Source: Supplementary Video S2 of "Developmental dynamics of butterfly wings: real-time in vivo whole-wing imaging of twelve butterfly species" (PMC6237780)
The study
The authors lift the forewing of a freshly formed pupa with forceps, cover the exposed wing surfaces with transparent plastic wrap, and photograph the living wings until the adult is due to emerge. They compare twelve butterfly species.

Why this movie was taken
It records one individual of the peacock pansy, Junonia almana, a species chosen for its large eyespots. It is a different animal from Video S1. The subject is the dorsal surface of the hindwing, exposed on the pupal body; the lifted forewing is the flap at the right. Lifted forewings often die in this preparation; the paper does not state the fate of this one. There is no stain or fluorescent marker: colours are the natural appearance in ordinary photographs (single view, digital camera with macro lens). Pictures were taken every 1 min, starting within 1 h after pupation and continuing for days. The real time per movie frame is not stated, and many frames are repeats. No clock or scale bar is visible in the two frames checked.

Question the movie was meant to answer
How does the hindwing change in appearance, size, movement and colour during pupal life, and where and in what order do any changes occur?

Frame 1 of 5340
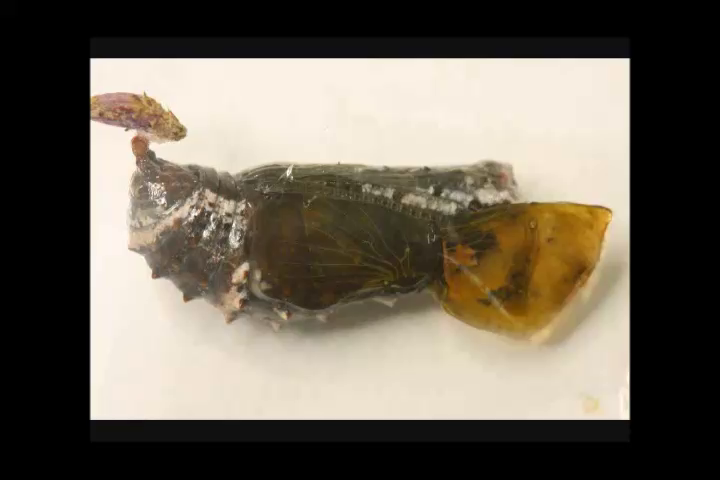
The hindwing of this peacock pansy pupa is still a living, transparent sac. Two epithelial sheets lie back to back beneath thin pupal cuticle, with haemolymph between them and tracheae supplying oxygen. Pale tracheae fan out from the wing base, beside the lifted forewing, toward the distal margin over the abdomen; they probably stand out because they are filled with air. No eyespot or adult scale colour is visible, and the dark, mottled tone is probably mostly the body seen through the wing.

In other butterflies, single epithelial cells become scale precursors, each building one scale. Eyespot organisers signal to their neighbours around pupation, fixing colour fates days before pigment appears, while haemolymph pressure and contractions move and reshape the tissue. Pigments then mature in sequence, often pale and red ones before dark melanins.

The movie tests where and in what order such changes happen in one intact wing, so the smooth, unpatterned surface here is the baseline. The lifted forewing is stretched out as a translucent flap with dark patches; these could be damage or melanisation, but one frame cannot show whether it is alive. The exposed hindwing shows no obvious wound, though the surgery and plastic cover could still alter its development.

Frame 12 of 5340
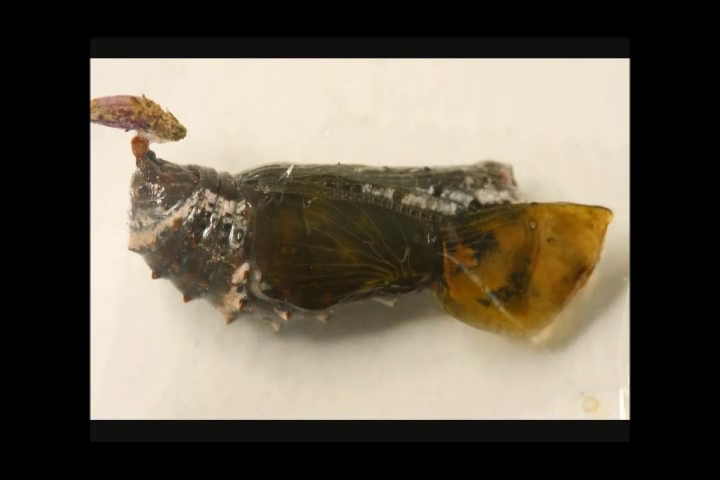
The hindwing has not visibly changed: its tracheae keep the same branches and kinks from the wing base toward the distal margin, and the wing outline holds its position against the abdomen. Some tracheae look finer and easier to trace, but the whole picture is crisper and slightly darker, so this is no evidence of new branching or air filling.

No eyespot, scale colour or lasting contraction has appeared. That fits an early pupal wing, in which other butterflies' epithelial cells are still dividing and exchanging patterning signals, and transparent cells can do this without altering the wing's appearance. The lifted forewing's dark patches have not spread either, so there is no sign of progressive melanisation, though the interval is probably too short to exclude a slow response. Earlier I called the hindwing living; that is an inference from the preparation, which these still views do not yet test.

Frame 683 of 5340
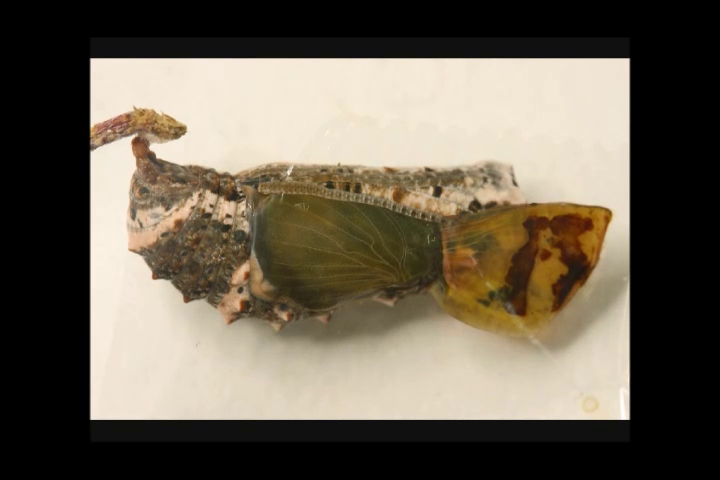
The lifted forewing is melanising, probably because its tissue was injured or exposed. Dark, sharp-edged patches formed quickly across its distal half, then barely spread, while the basal patches present from the start stayed put. In insects, damage activates prophenoloxidase in haemolymph and cuticle, and the resulting quinones polymerise into melanin. The irregular outlines and early onset argue against scale pigment, but do not prove the whole forewing is dead.

The body's pupal cuticle changed from glossy to matte and acquired pale bands and dark spots, as expected of normal tanning and pigmentation.

The hindwing has escaped such patches and has begun to contract. A lighter, more veiled zone spreads from the base and centre toward the distal margin, leaving a dark strip along the distal cuticle and the rear corner last. In the related blue pansy, cell-row arrangement and a front probably sealing the two epithelia together both advance in this direction (PMC3931798); either would fit, though tissue shifting beneath the wing is not excluded. About two-thirds of the way through, the tracheae start to twitch back and forth, weakly at first and then by about 1% of the wing's length, while the cuticle beside them stays still. This fits the slow contraction pulses known in that species. No eyespot has appeared, so visible scale pigmentation has not begun.

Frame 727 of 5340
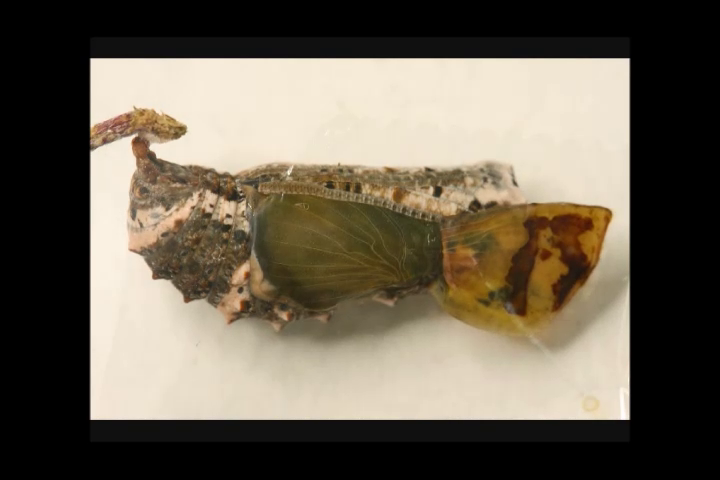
The hindwing is still contracting as this interval opens, then falls quiet. Its tracheae first shift by about half a percent of the wing's length between pictures while the neighbouring cuticle stays still, and later hardly move, so the pulses seem to come in bouts. In the blue pansy such slow pulses recur every 10–20 minutes during the second to fourth days (PMC3931798); their function is unknown.

The tissue between the tracheae also pales slightly, by about 3–8%, while the blank background stays constant, so it is probably still losing transparency. The wing's cuticular outline is fixed, and no eyespot, ring or scale colour emerges.

The forewing's melanised patches keep their edges, which supports a local reaction that has run its course rather than one still spreading. The pupal cuticle's bands and spots are likewise stable, suggesting its tanning is largely finished.

The veiling could come from epithelial cells thickening or arranging into rows, or from the first scale growth. Individual cells and scales are not resolved in this view.

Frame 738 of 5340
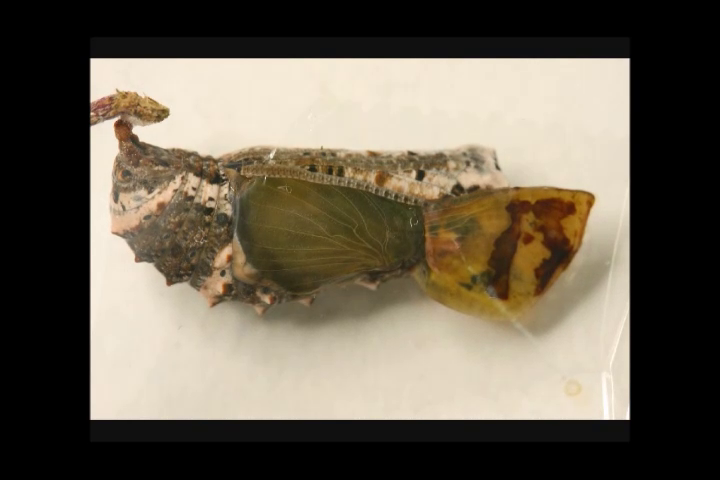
The hindwing is still in its unpigmented phase, with no sign of development or contraction over this interval. The pupa has not wriggled either: its abdomen, wings, attachment twig and even a mark on the background all shifted together by the same amount, so the preparation or camera was moved. Relative to the body, the hindwing keeps its outline, its tracheae keep their courses, and the abdominal segments keep their spacing.

The wing epithelium remains evenly translucent, without eyespot rings or scale colour. The forewing's melanised patches also hold their edges, further support for a reaction that has stopped spreading. Because the body came through the move without a lasting change in posture, and the hindwing without new dark patches, there is no visible sign of handling injury. Scale cells are probably continuing to build their colourless cuticle, but this view cannot show that.

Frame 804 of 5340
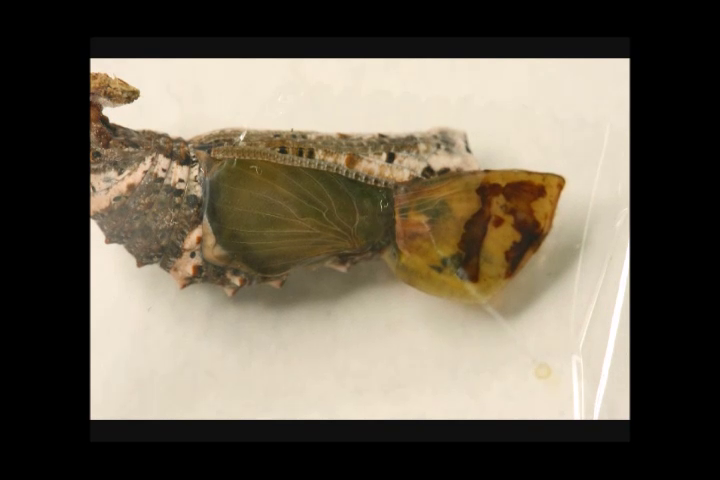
The hindwing stays unpigmented but resumes contracting late in this interval. Its tracheae are almost still at first, then swing back and forth by about half a percent of the wing's length between pictures while the cuticle beside them hardly moves. The swings reverse within a few pictures, so they are pulses of the tissue, not a lasting shortening.

A separate, larger jump displaces body, wings, twig and the background mark together, as in the earlier shift, so there the camera or preparation moved and the abdomen did not wriggle. The pulses begin before that jump and differ from it in leaving the cuticle behind.

The epithelium is still translucent, without eyespot foci, rings or scale colour. Its slightly hazier tone appears only with the new position, so altered light off the cuticle or plastic cover explains it as well as any tissue change. The forewing's melanised patches keep their boundaries, and no such response has begun in the hindwing. Renewed pulsing shows that the hindwing tissue is alive and mechanically active, which a still, transparent surface alone could not.

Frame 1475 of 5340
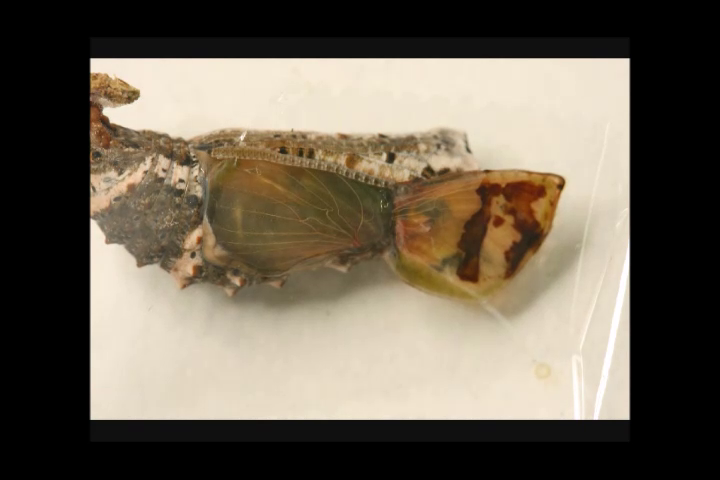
The hindwing is reshaping itself inside the fixed pupal cuticle. Its tracheae jerk back and forth in bouts, by up to about 1% of the wing's length, while the cuticle stays still, and they also creep toward the base by about 3% as their bends deepen. At the distal corner beside the antenna an epithelial edge draws away from the cuticle, leaving a darker, greenish, probably fluid-filled gap. In the pale grass blue, tracheae also move toward the base, and dorsal and ventral epithelia retreat separately while the wing adjusts its periphery (PMC8320941); the same process is probable here.

Diffuse, warm-toned areas build up beside the antenna, and later a pale streak appears toward the distal margin. They are blurred, pass beneath sharp tracheae and match no eyespot, so they are probably deeper tissue or altered haemolymph; very early pigment is less likely. The basal tracheae turn ruddier for an unclear reason.

The forewing adjusts its edge too. A pale diagonal border separates its basal tissue from the yellow-green lower lobe, and the lobe draws back, leaving a thin clear rim. In another peacock pansy of this study, an almost unmelanised forewing forms similar edges, so adjustment explains this better than leakage. The main patches hold, but a small dark spot at the tip shows that melanisation had not entirely stopped.

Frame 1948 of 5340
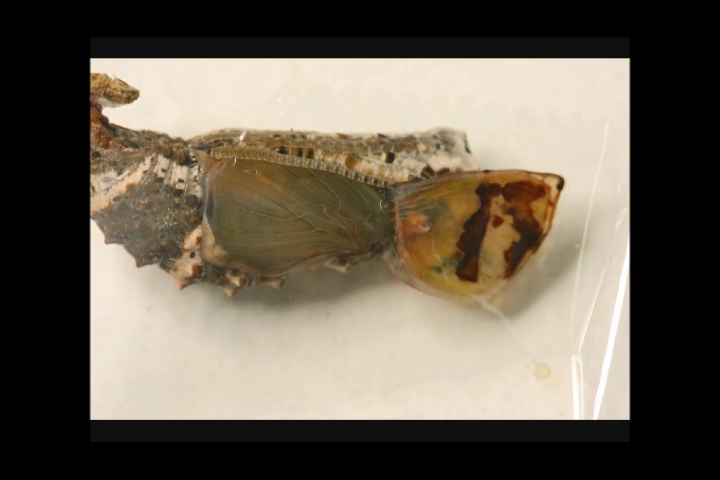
The hindwing contracts most vigorously here and takes on a new margin. Strong pulses swing the tracheae by about 1% of the wing's length while the cuticle stays still, and the tracheal net moves a further 3% toward the base, becoming wavier. During the first half of the interval, tissue refills the gap beside the antenna. A second, pale edge then pulls back from the distal cuticle by several percent of the wing's length. In the pale grass blue, one epithelium shrinks, then expands until both meet along a whitish edge (PMC8320941), which would explain this order.

Fine striations cross the tracheae distally while the pulses strengthen, then weaken. About fifty would span the wing, too coarse for single scale rows, so folds in the contracting tissue are more likely; folding accompanies pulses in the blue pansy (PMC3931798). The warm areas and pale streak fade under an even grey-olive haze, probably from growing scale cuticle, supporting deeper tissue rather than pigment. No eyespot has appeared.

The forewing's yellow-green lobe withdraws from its outer cuticle while the inner diagonal border disappears, leaving one smooth edge. This fits its two epithelia meeting, so living tissue probably persists around the injury, although its base shows no comparable pulsing. Its tip spot enlarges and blackens, showing continued local melanisation.

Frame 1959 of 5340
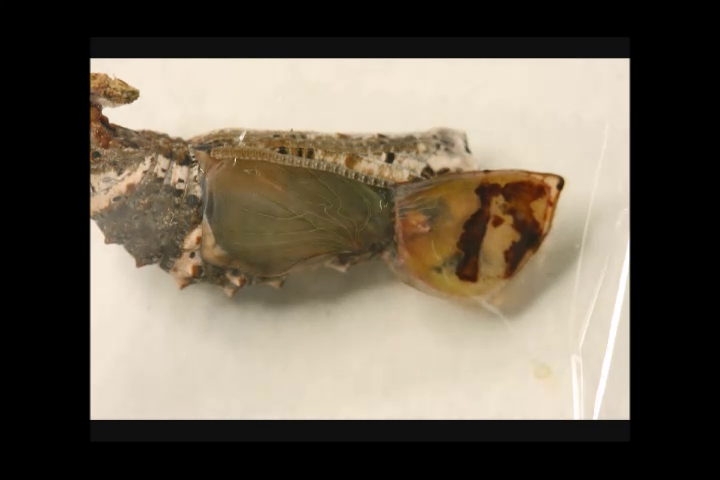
The hindwing is still pulsing gently, but takes no developmental step over this short interval. Its tracheae move toward the hinge by about 0.3% of the wing's length while the cuticle beside them stays still. No eyespot focus, ring or scale colour has appeared, and the newly formed distal margin keeps its distance from the pupal cuticle.

The distal ends of the tracheae and the fine striations across them fade within a few pictures. A faint stain on the background softens too, so lost image detail explains this better than rapid clouding of the wing, regression of its tracheae or sudden smoothing of its folds. The slower loss of transparency seen earlier still fits scale cells probably building colourless cuticle.

The forewing's melanised patches and blackened tip keep their edges, and its lower lobe draws in no further, so neither the injury response nor the edge adjustment visibly advances here.

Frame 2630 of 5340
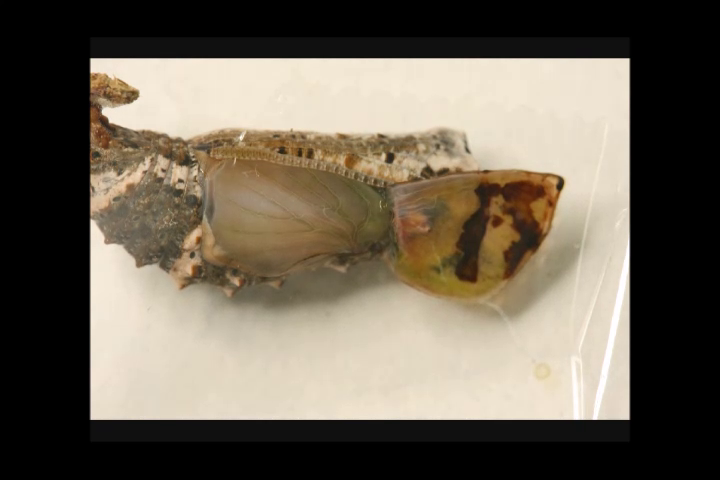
The hindwing stops contracting and then whitens, as if finishing its reshaping before its scales mature. The tracheae still swing by about half a percent of the wing's length early in the interval, then come almost to rest and hold their positions. The pale distal margin also settles, several percent of the wing's length inside the pupal cuticle. In the blue pansy the pulses likewise weaken and cease as the tissue turns grey-white (PMC3931798).

A pale haze then builds, first across the central and distal wing, later toward the base and rear margin, leaving a greenish, clearer zone beside the hinge. The tracheae, once bright against the dark body, end as thin, often darker lines between paler strips, as expected if the tissue around them becomes more reflective. Scales maturing as colourless, light-scattering cuticle are the likely cause; altered haemolymph or pale fat body beneath could contribute. No eyespot, ring or coloured scale is visible.

The forewing's melanised patches keep their edges, but yellow-green content moves outward again in its lower lobe. In the pale grass blue, the joined epithelia slowly expand after their edges meet (PMC8320941); such expansion or redistributed haemolymph would explain the refilling.

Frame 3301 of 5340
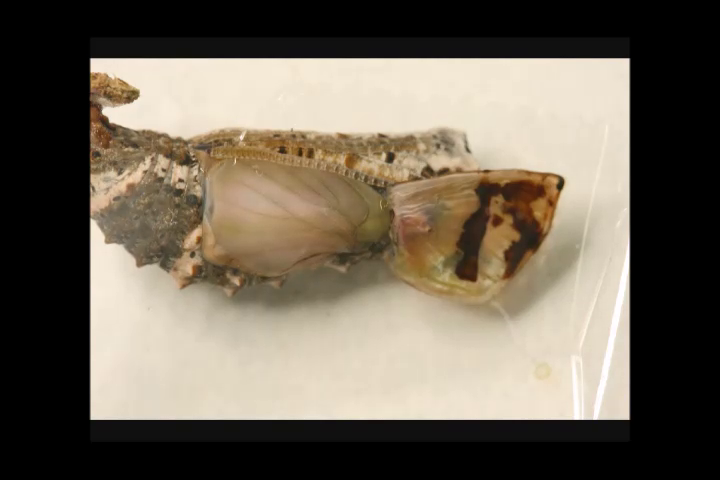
The hindwing continues to whiten, most likely because its maturing scales now scatter more light while still lacking pigment. The tissue between the veins steadily becomes paler and slightly pinker, while the tracheae lose their sharp outlines and survive as soft, darker tracks, as expected if an increasingly opaque layer covers them. The hinge zone stays greenish and clearer, so the base still lags. The pink cast is diffuse and follows no eyespot or band, and the lighting is steady. It may come from tissue beneath, and it adds no yellow or orange, so it is unlikely to be early wing pigment. The distal margin keeps its place inside the cuticle, so the wing is maturing without visible expansion.

The forewing again loses yellow-green content from its lower lobe, mostly in the first half of the interval, and its base and lobe then crease. Its melanised patches keep their edges. A forewing with almost no melanisation, in another peacock pansy of this study, pales and creases in the same way as its hindwing whitens. These changes therefore need not mean a failing flap; scale growth, crowding of the tissue or haemolymph leaving the wing could each contribute.

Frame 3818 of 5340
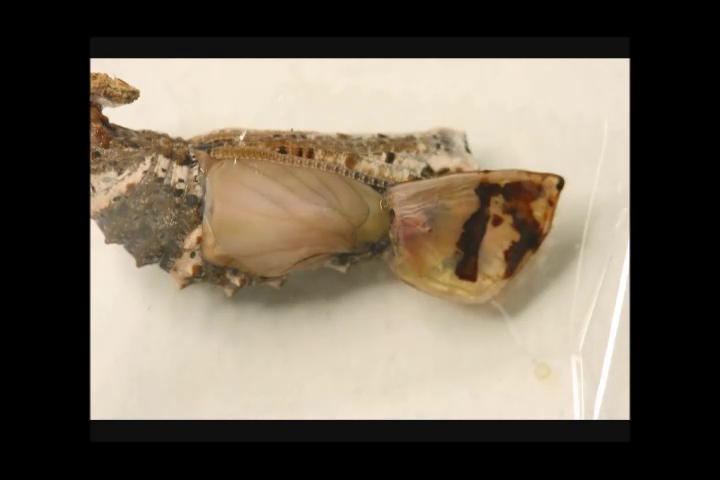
The hindwing is passing from whitish opacity to a warmer tone, perhaps as the first orange or yellow pigment appears in its scales, though this is not yet certain. The pinkish-grey tissue turns slowly to peach and cream across the distal wing, the rear margin and the base. The adult peacock pansy's ground colour is orange, and in other butterflies such pigments precede black melanin, so the hue and order fit. The warming is slight, under about 10%, but the pupal cuticle and background stay the same, so it belongs to the animal and not to the lighting. It is diffuse and marks out no eyespot or band, so yellowing cuticle or deeper tissue could also produce it.

The tracheae and developing veins remain soft, darker tracks on unchanged courses, and the hinge zone yellows but still lags behind the rest. The outline holds, so the wing matures without visible expansion.

The forewing's melanised patches are stable, while the remaining green in its lower lobe fades towards pale yellow. Continued maturation, fluid loss or breakdown would each fit, so this does not settle whether scale cells survive there.

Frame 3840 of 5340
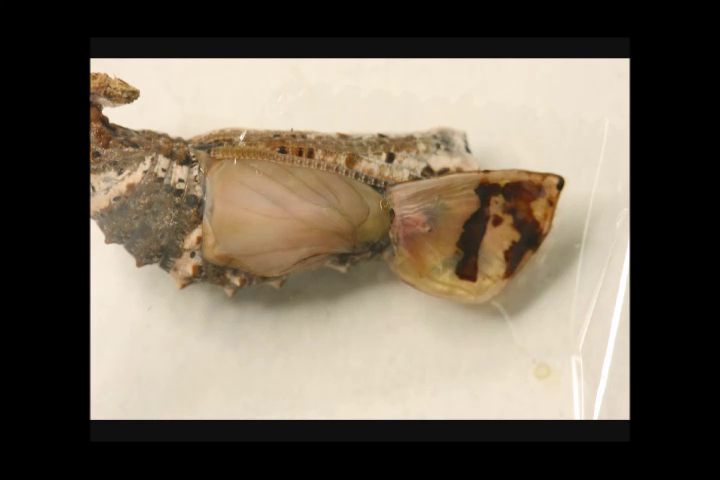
The hindwing makes no visible developmental step over this short interval. The tissue between its veins keeps the same diffuse peach-cream tone, and the greenish hinge zone still lags behind. The small warm shift is shared by the blank background, so it reflects lighting rather than new pigment. My tentative reading of early orange or yellow pigment therefore gains no support here, though pigment accumulating over hours or days could easily escape so short a look.

No eyespot focus, ring or dark scale has appeared, so there is no sign that melanin deposition has begun. The veins and tracheae hold their courses and the outline is steady, without a lasting contraction. Scale cells are probably still maturing their cuticle and perhaps starting pigment synthesis, neither of which can be resolved here.

The forewing's melanised patches, creases and pale yellow lower lobe are also unchanged, so any fluid loss or collapse in that flap is slow or has paused.

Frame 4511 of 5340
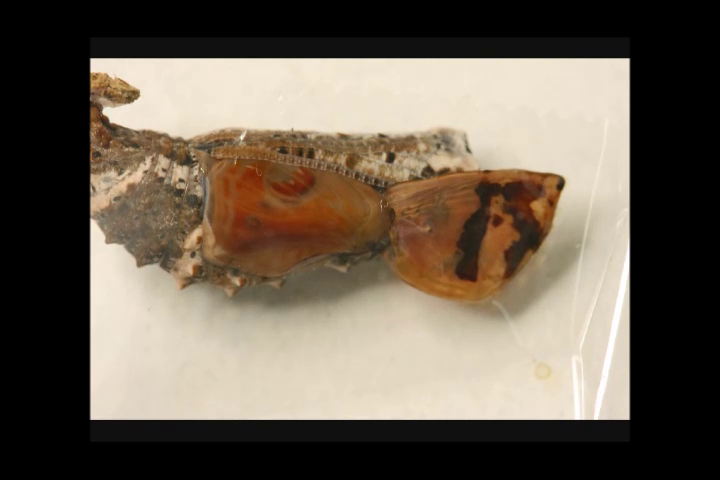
The hindwing has begun depositing scale pigment, revealing colour fates that its cells probably acquired days earlier. After little initial change, faint orange appears at two eyespot sites. It becomes a broad crescent in the large eyespot beside the antenna and a small ring in the rear one, while orange spreads through the surrounding distal and central wing. These areas then deepen quickly to red-orange, leaving pale rings and wavy submarginal bands. Ommochromes are the likely pigments, as in related butterflies. Grey-dark tones follow in the small eyespot and around the large one, consistent with melanin starting later. The base and front and rear edges lag, and pigmented scales hide the tracheae while the outline holds.

Since clear pigment starts at the eyespots, the earlier diffuse peach remains doubtful as pigment.

The forewing's base and lower lobe turn orange-brown, mostly late, between unchanged melanised patches. Surviving scale cells could be making pigment, but tanning or tissue breakdown remains possible without a recognisable pattern.

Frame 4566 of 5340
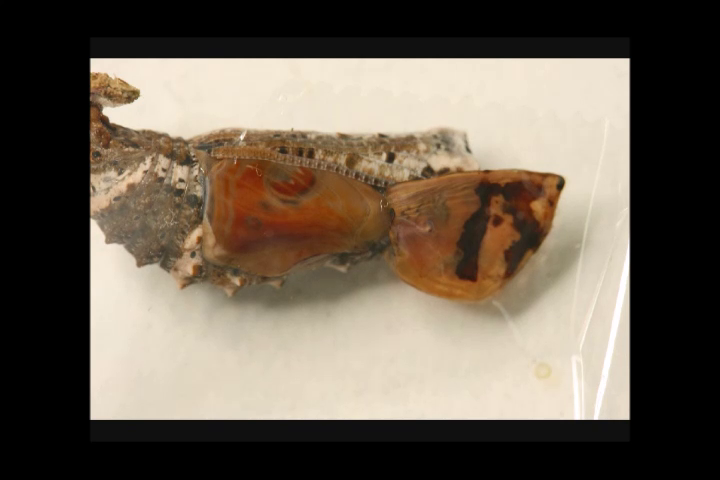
The hindwing is now adding dark pigment within its orange pattern, consistent with melanin-producing scale cells maturing after the ommochrome-type ones. The grey arc on the rear side of the large eyespot gradually darkens into a clearer outer ring, while the small eyespot sharpens into a dark ring around its centre. Grey edging along the distal margin makes the wavy submarginal bands more distinct. The red-orange field and crescent hardly deepen, so the selective darkening is unlikely to be a lighting effect. In other butterflies, cells at different distances from an eyespot organiser take different colour fates and then make pigment on different schedules, which would explain these concentric rings.

The hinge and rear margin still lag, and the outline holds.

On the lifted forewing, a grey smudge and fine dark streaks strengthen near the base, while the older melanised patches keep their edges. Late scale melanin is possible and would imply surviving cells, but the irregular mark could equally be tissue shrinkage or further injury melanisation.

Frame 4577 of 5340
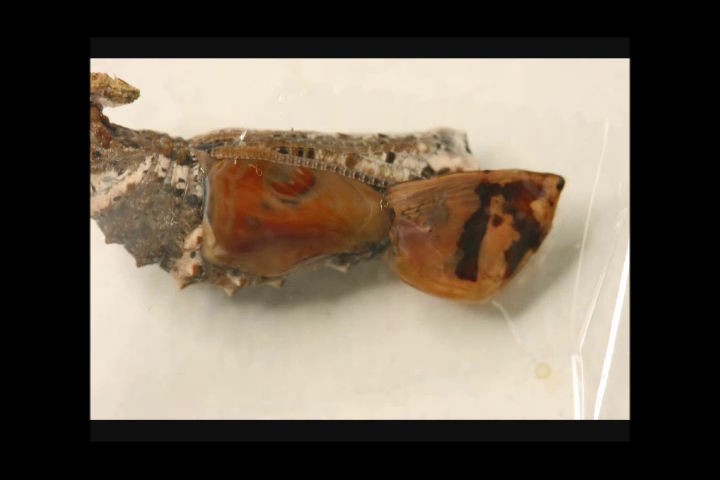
The hindwing makes no convincing developmental step over this short interval. It keeps the state reached earlier: an orange field and red-orange crescent, probably coloured by ommochromes, with dark pigment still limited mainly to the large eyespot's outer arc, the small eyespot and the distal margin. The grey arc persists without clear further darkening, so melanin is probably building too slowly to register here, though a real pause cannot be excluded.

The small eyespot's ring loses definition within a few pictures, but a faint stain on the background softens too, so this is lost image detail rather than scale cells losing pigment. Some of the sharpening I described in that eyespot may therefore also have come from image quality, while the lasting grey arc remains better evidence for late melanin.

The hinge and rear margin still lag, and the outline is steady. The forewing's basal smudge, streaks and melanised patches also hold, leaving its survival unresolved.

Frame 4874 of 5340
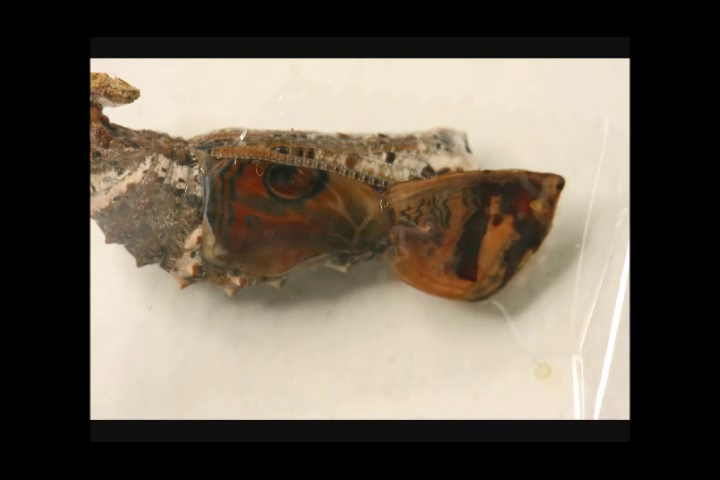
The hindwing is now laying down dark scale pigment, probably melanin, in a regional sequence over the existing orange pattern. In the large eyespot, the outer arc deepens first and extends into a nearly complete ring, while a dark core forms inside the red disc and a pale ring persists between them. The wavy submarginal lines blacken next, mainly from mid-interval. The base darkens last, from its rear part, leaving branching veins pale. Different scale-cell fates and pigment schedules would explain this selective order; the small eyespot changes little and the rear margin still lags. The outline holds, so this is pigmentation without visible expansion.

The forewing's basal smudge resolves into nested, wavy dark lines that steadily sharpen, and its free lower edge darkens late. Such ordered lines resemble normal pansy wing bars, so patterned scale cells at the base probably survived, between injury-melanised patches that keep their main edges.

